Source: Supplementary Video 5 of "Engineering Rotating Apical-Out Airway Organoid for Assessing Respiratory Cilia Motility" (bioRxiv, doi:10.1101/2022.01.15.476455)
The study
The authors grow organoids from human airway basal stem cells in suspension so that the ciliated apical surface faces outwards, embed them in Matrigel, and test whether movement of the whole organoid can serve as a readout of cilia motility.

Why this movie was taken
It compares mature organoids (day 21-28) from a healthy donor (top row) and from a donor with primary ciliary dyskinesia (PCD), an inherited disorder of motile cilia, carrying CCDC39 mutations (bottom row). Left: the organoid video, cropped to a region of interest. Middle: the same video with computer tracking; green marks are grid points placed on the image and their trajectories. In a related movie the traces are reset every 1 s; whether that applies here is not stated. Right: time-synchronised plot of angular velocity (rad/sec, blue line) against time (0-5 s). No fluorescent marker is described for this movie. 125 frames cover the 5 s of the plot. No scale bar.

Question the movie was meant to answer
How does each organoid move, if at all, over the recording, and do the healthy and PCD organoids differ?

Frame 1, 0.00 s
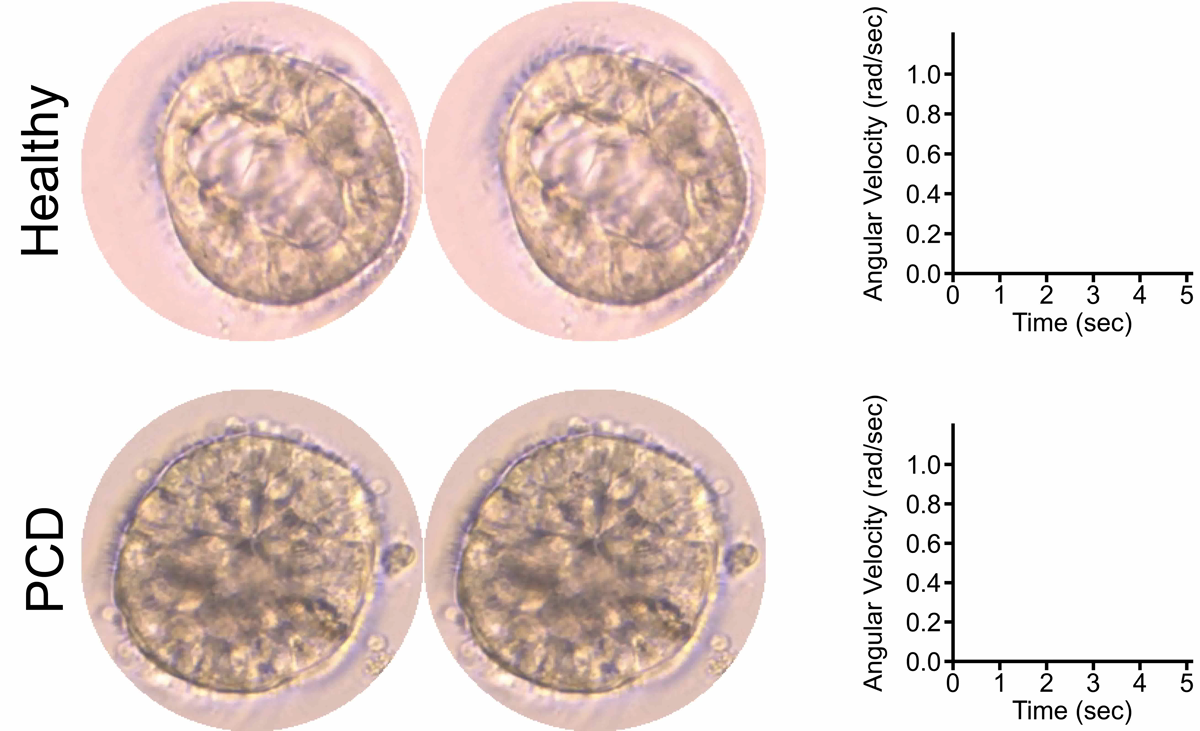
Each organoid is a closed ball of human airway epithelium turned inside out, so its multiciliated cells should beat outward against the Matrigel around them rather than into a lumen. In the healthy organoid a thick epithelial wall surrounds a paler central cavity, and the fine fringe along parts of its outer edge is probably cilia. The PCD organoid looks more solid, with no clear cavity in this focal plane. Small round bodies, probably shed cells or blebs, dot its surface, and a thin fringe may also be present there.

In normal cilia, axonemal dyneins slide the microtubule doublets to produce bending. CCDC39, with CCDC40, forms the molecular ruler that sets the 96-nm repeat along each doublet. From other work, its loss misplaces inner dynein arms and nexin-dynein links and disorganises the microtubules, so cilia still form but beat stiffly, with low amplitude, or not at all.

At this scale viscosity dominates and inertia is negligible, so an organoid turns only while its cilia supply a net torque. Rotation therefore reports beating summed over the surface, and also depends on how well beat directions align and how tightly the gel grips. A single frame cannot show motion, and both velocity plots are still empty, so neither organoid's motility can yet be judged.

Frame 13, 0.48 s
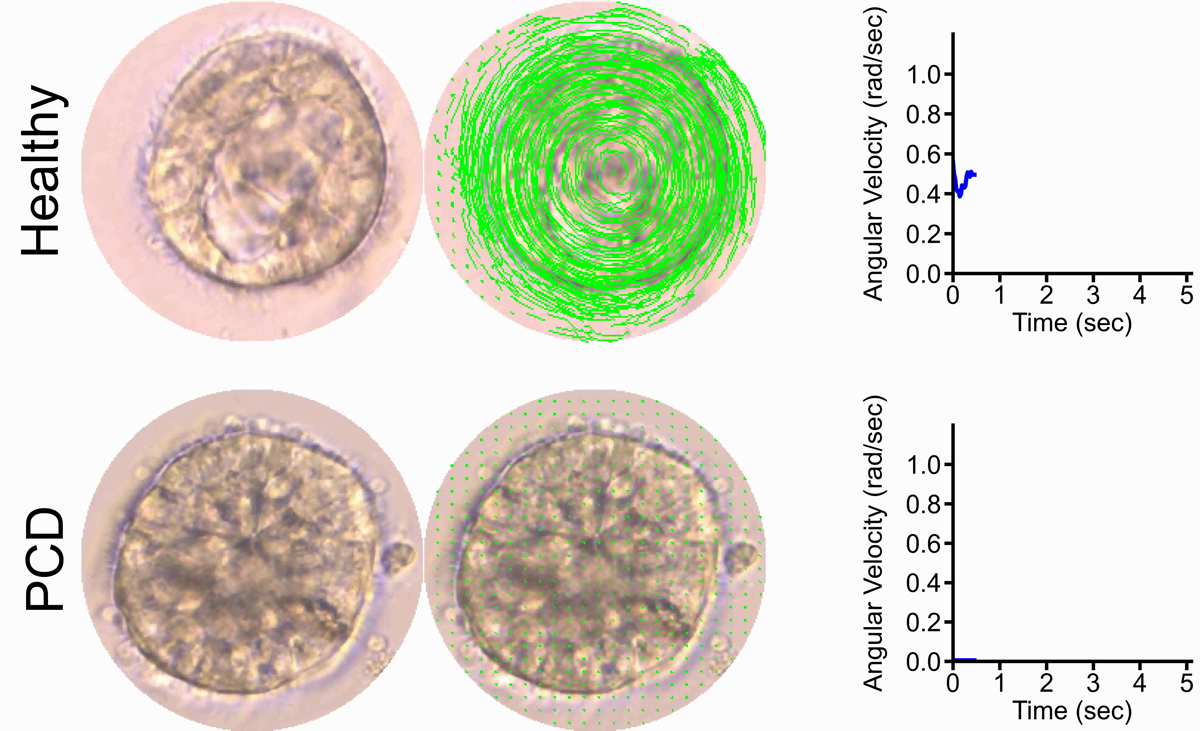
The healthy organoid is spinning as a whole: its cavity and the wall around it swing counterclockwise by about a quarter turn, and tracked points sweep concentric arcs. Cilia are probably beating with enough shared direction around the surface to give a steady net torque. The organoid also shifts slightly, and its cavity changes outline, so the spin axis is probably off-centre or tilted. Motion extends just beyond the epithelium but fades to nearly still points farther out, suggesting that the organoid slips within a thin fluid or softened layer while the outer gel holds firm.

The plotted speed dips from about 0.55 to 0.4, then recovers to 0.5 rad/sec. That predicts only about 14° of turning, so its time scale or units may not match the movie.

The PCD organoid stays still, its attached bodies unmoved and its velocity near zero. This fits failed ciliary bending from CCDC39 loss, but poorly aligned beating or a tighter gel could also abolish rotation.

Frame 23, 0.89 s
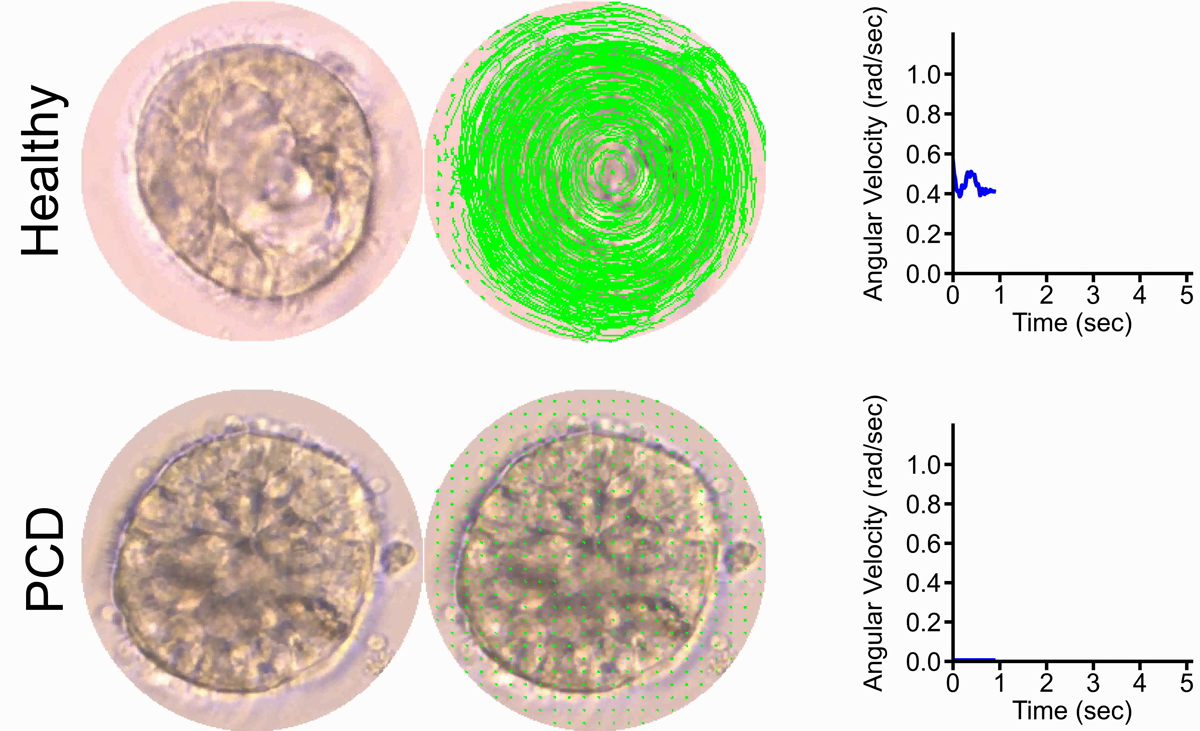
The healthy organoid keeps spinning counterclockwise, with the lower lobe of its cavity swinging roughly another 70° toward the opposite side, or about 7° per frame. Its cilia are therefore sustaining a net torque rather than giving a brief kick. The plotted velocity falls from about 0.5 to 0.4 rad/sec, then levels off. With inertia negligible, a real dip would mean that propulsion weakened or drag rose, but the visible turning barely slows, so tracking error is as likely and ciliary beating need not have changed.

The whole ball also shifts sideways, and a bright structure comes into view within its cavity. This supports an off-centre, tilted axis that brings different depths into focus.

The visible turn again exceeds the roughly 10° the plot predicts. Playback scaling, a units error or averaging in still gel points could explain this, so the healthy-PCD contrast is safer than the absolute value.

The PCD organoid and its attached bodies remain fixed, showing no net rotation; weak or uncoordinated beating remains possible.

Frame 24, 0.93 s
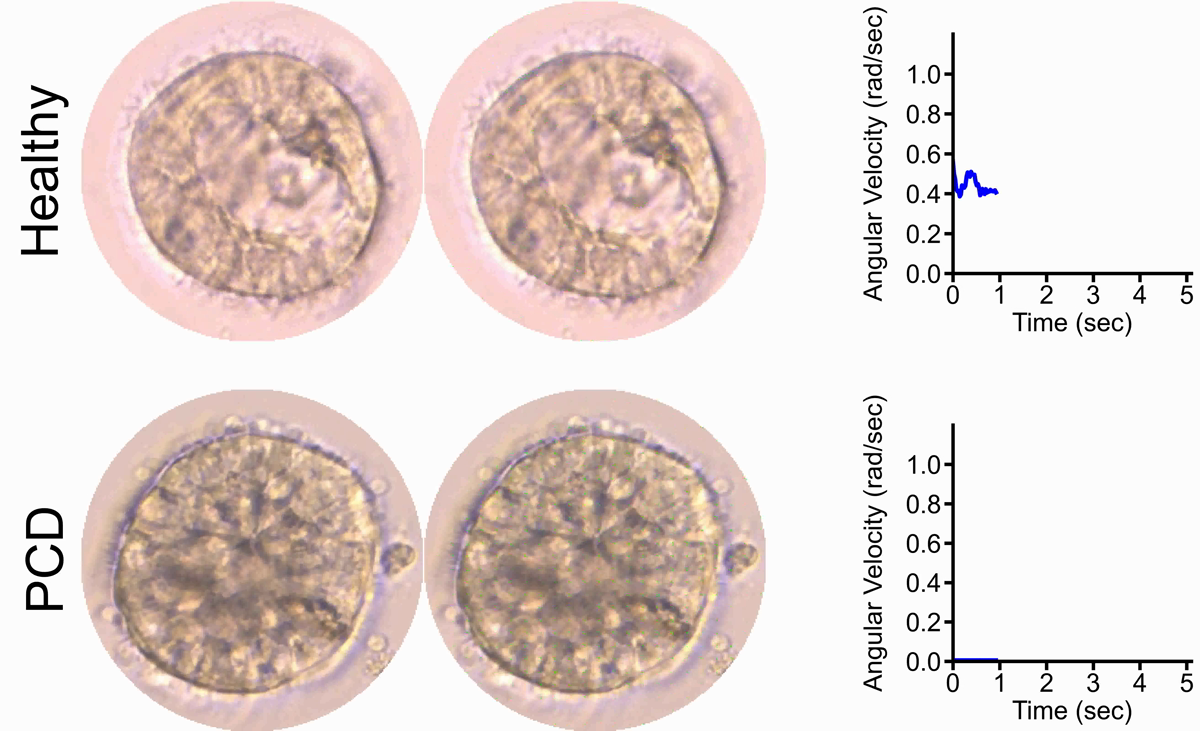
The healthy organoid keeps turning counterclockwise under ciliary torque: between adjacent frames, the bright structure in its cavity and the dark patch beside it swing together by about 25°. Wall and cavity contents move as one, so the epithelium probably turns as a nearly rigid shell. The tracks vanish because they are reset, not because rotation stops.

This step is more than three times the 7° or so per frame of the preceding interval, while the plot stays near 0.4 rad/sec. Because the jump falls exactly on the reset, a few frames of the recording were probably skipped there; a one-frame burst of ciliary force is a poor explanation.

Even the usual 7° per frame is far more than the roughly 1° that 0.4 rad/sec predicts in 0.04 s. The recording may therefore be sped up relative to the axis, or the plotted value may be scaled or averaged differently from the visible turn.

The PCD organoid and its attached bodies remain still, with velocity near zero.

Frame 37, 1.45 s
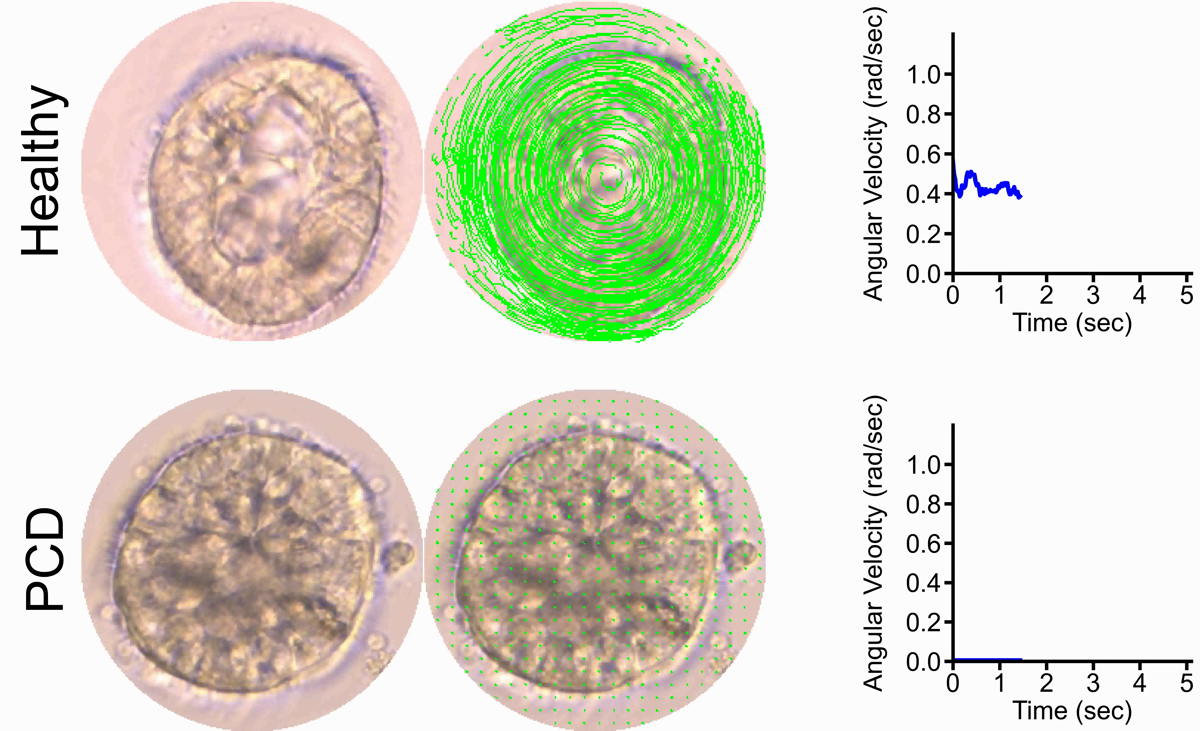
The healthy organoid keeps spinning counterclockwise, so its cilia still supply a net torque. It turns by slightly more than a quarter, about 98° or 7-8° per frame: a dark patch in the epithelial wall travels along the lower margin while the cavity turns with it. The slightly oval ball also swings its long axis around and shifts sideways, so its uneven outline probably meets changing resistance from the gel. That could contribute to the small plotted rise to about 0.45 and fall to just under 0.4 rad/sec without any change in ciliary beat, though tracking error could too.

The freshly reset tracks begin as short arcs and lengthen gradually as rotation continues, until neighbouring arcs overlap and look like full circles. The plot predicts about 12° here, roughly eight times less than the visible turn, perhaps because playback is sped up.

The PCD organoid's tracked points remain dots, showing no detectable rotation or drift.

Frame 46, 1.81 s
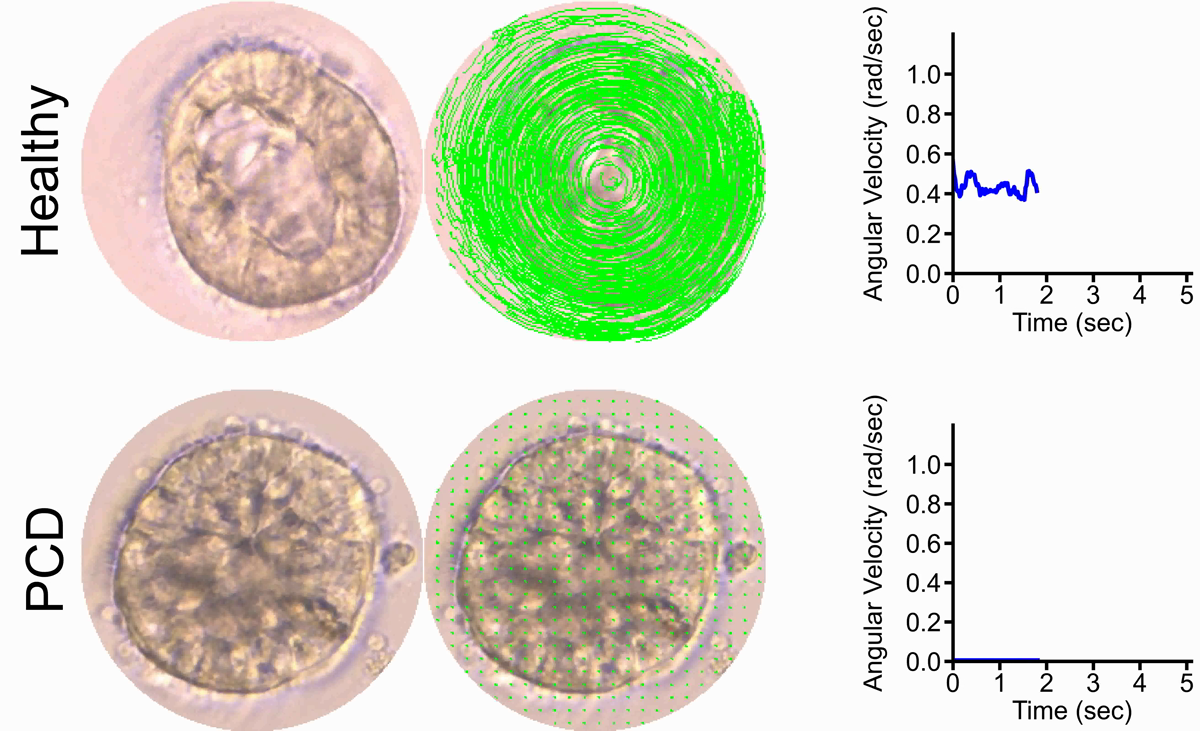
The healthy organoid keeps turning counterclockwise, so its cilia still provide an unbroken net torque. The cavity swings about 60° together with the surrounding wall, again like a nearly rigid shell. The dark patch in that wall fades as it moves around the flank, while the cavity outline changes and the ball slides sideways, which is what a tilted axis carrying structures through focus would produce.

The plotted speed bottoms near 0.37, jumps to about 0.5 within about three frames, then falls back to just over 0.4 rad/sec. With negligible inertia, a brief release from gel drag could do this, but the organoid shows no matching burst, so tracking error from the sideways slide or changing focus is at least as likely. A sudden change in ciliary beating is not needed.

The turn is between 6° and 7° per frame here, about seven times what the plot predicts.

The PCD organoid still shows no detectable rotation.

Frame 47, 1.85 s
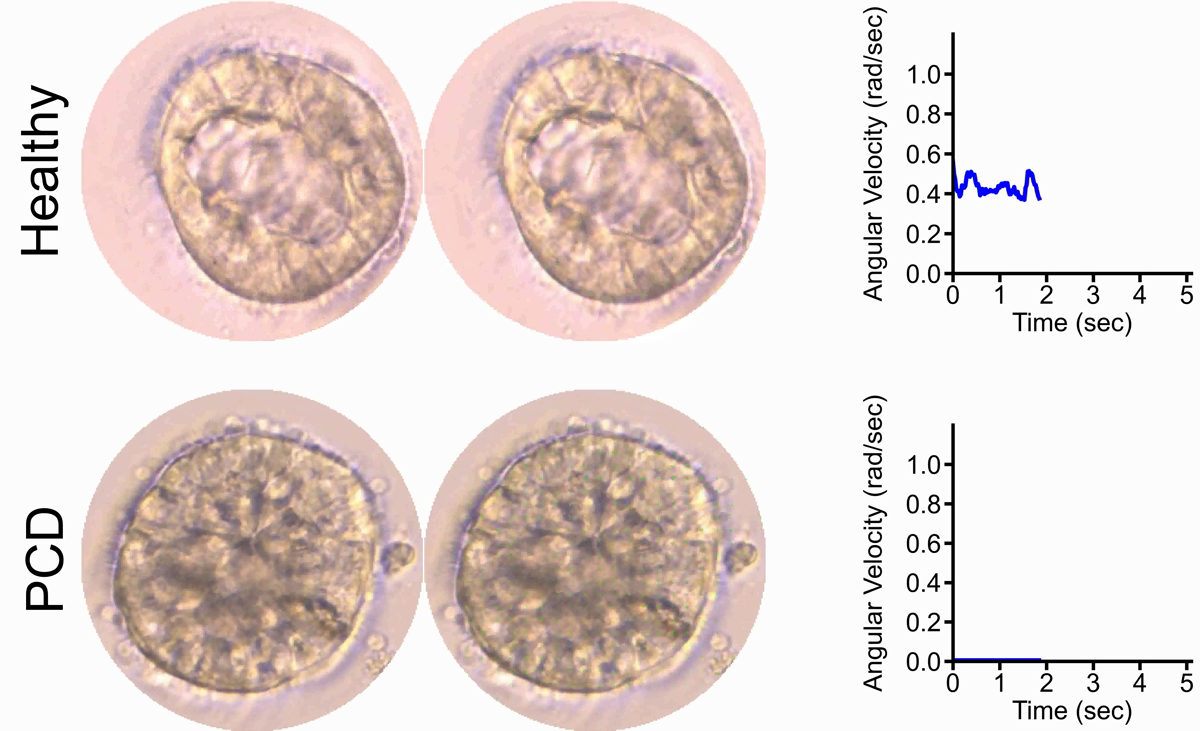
The healthy organoid completes its first visible revolution under ciliary torque: its cavity, dark wall patch and tilted oval outline now look almost exactly as they did at the start, 1.85 s earlier. The return of the same section in the same posture means the epithelium has kept its shape and turned about a stable axis.

In this one frame the cavity swings a further 20-25° counterclockwise, with the wall turning alongside. Fine radial lines across the wall are probably side borders of tall columnar cells, and they stay in register as the ball turns, consistent with a well-joined, nearly rigid epithelium. The plot slips only to about 0.38 rad/sec, so no burst of ciliary force is recorded; this step resembles the one at 0.93 s, also at a track reset, which again points to skipped frames.

The darker fringe keeps to roughly the same side, but its fine hair-like edge shifts part of the way with the wall. It is probably a mixture of cilia and optical shading, and cannot map cilia on its own.

The PCD organoid remains motionless, with velocity near zero.

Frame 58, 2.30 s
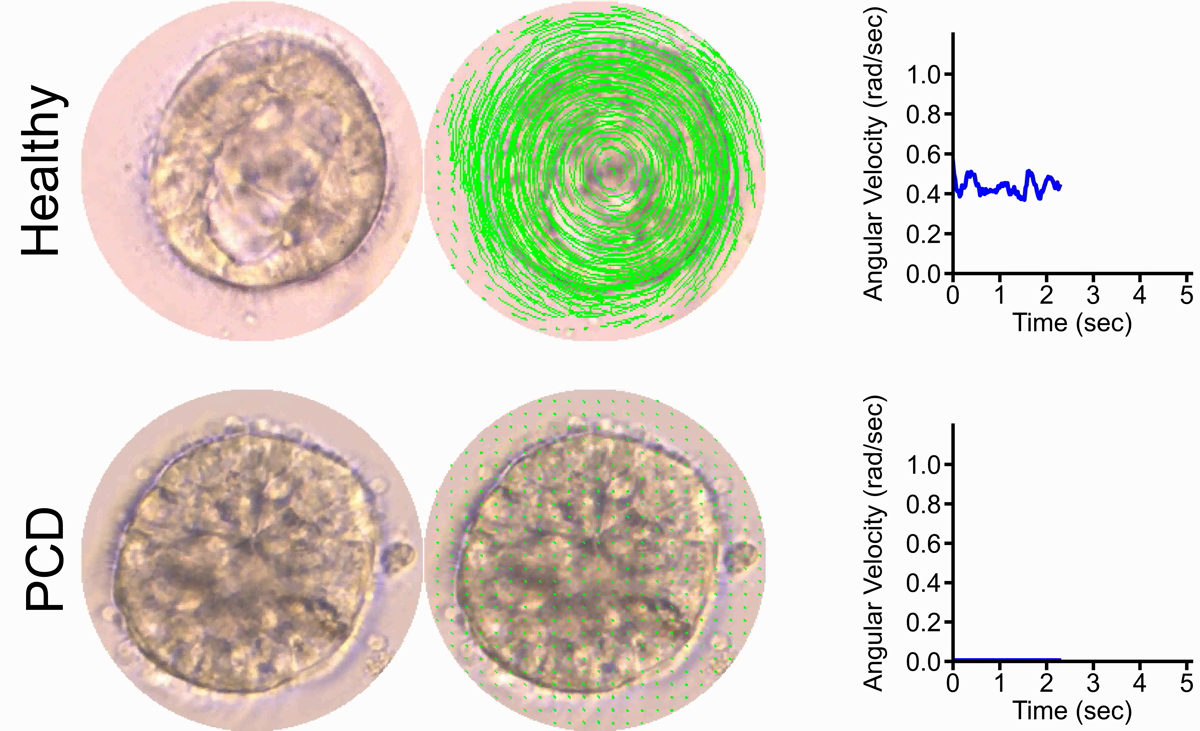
The healthy organoid's cilia keep driving a steady counterclockwise spin: the pointed end of its cavity swings about 80°, from the flank to the lower margin, and the wall turns with it. Tracked points trace arcs that lengthen smoothly, at 7-8° of turn per frame, with no jump between resets. The view closely repeats the one at about 0.5 s, one revolution earlier, so the second turn is following the first. The plot predicts only about 11°, so the mismatch stays near sevenfold.

The oval ball swings its long axis upright and shifts sideways, while mottled material comes into focus within its cavity, again suggesting a tilted axis. The plotted speed rises from about 0.37 to 0.48, then settles near 0.44 rad/sec. It keeps fluctuating around one level, as changing drag on an uneven body, or tracking error, could produce under fairly constant ciliary drive.

The PCD organoid's tracked points stay as dots and its velocity near zero, so any residual beating yields no detectable net torque.

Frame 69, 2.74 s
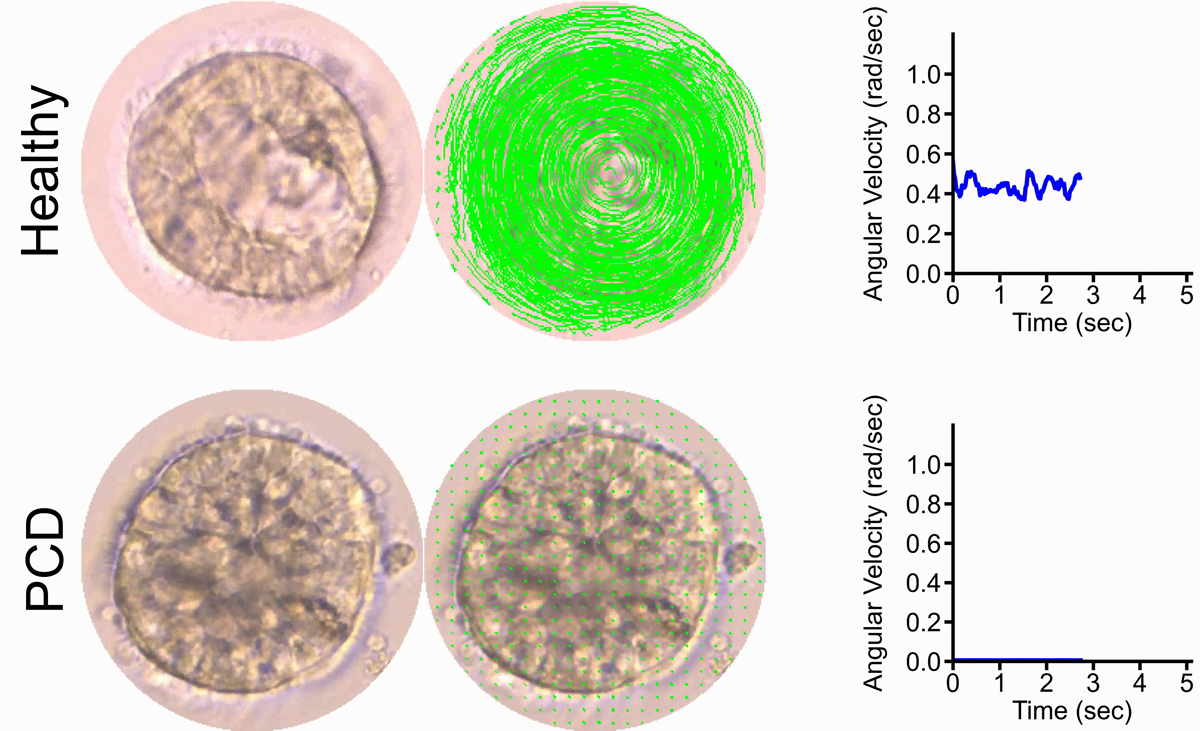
The healthy organoid's cilia keep up the counterclockwise drive, carrying the pointed end of its cavity about 90° from the lower margin to the lower flank, or 8° per frame. The plot dips from about 0.44 to 0.38 and rises to nearly 0.5 rad/sec, but the visible turn does not slow during that dip; it is, if anything, quicker there. The plotted dip is therefore not clear evidence that torque or drag changed, and tracking error as the oval ball tilts its long axis and shifts sideways is at least as likely.

A bright cavity structure beside a dark patch of wall comes into focus and matches the pair at 0.93 s closely. The organoid has made one revolution since then, as 7-8° per frame predicts. Their return also fits a fixed tilted axis, and therefore a stable torque pattern set by beat directions across the epithelium or an axis held by the gel pocket.

The PCD organoid still shows no detectable rotation.

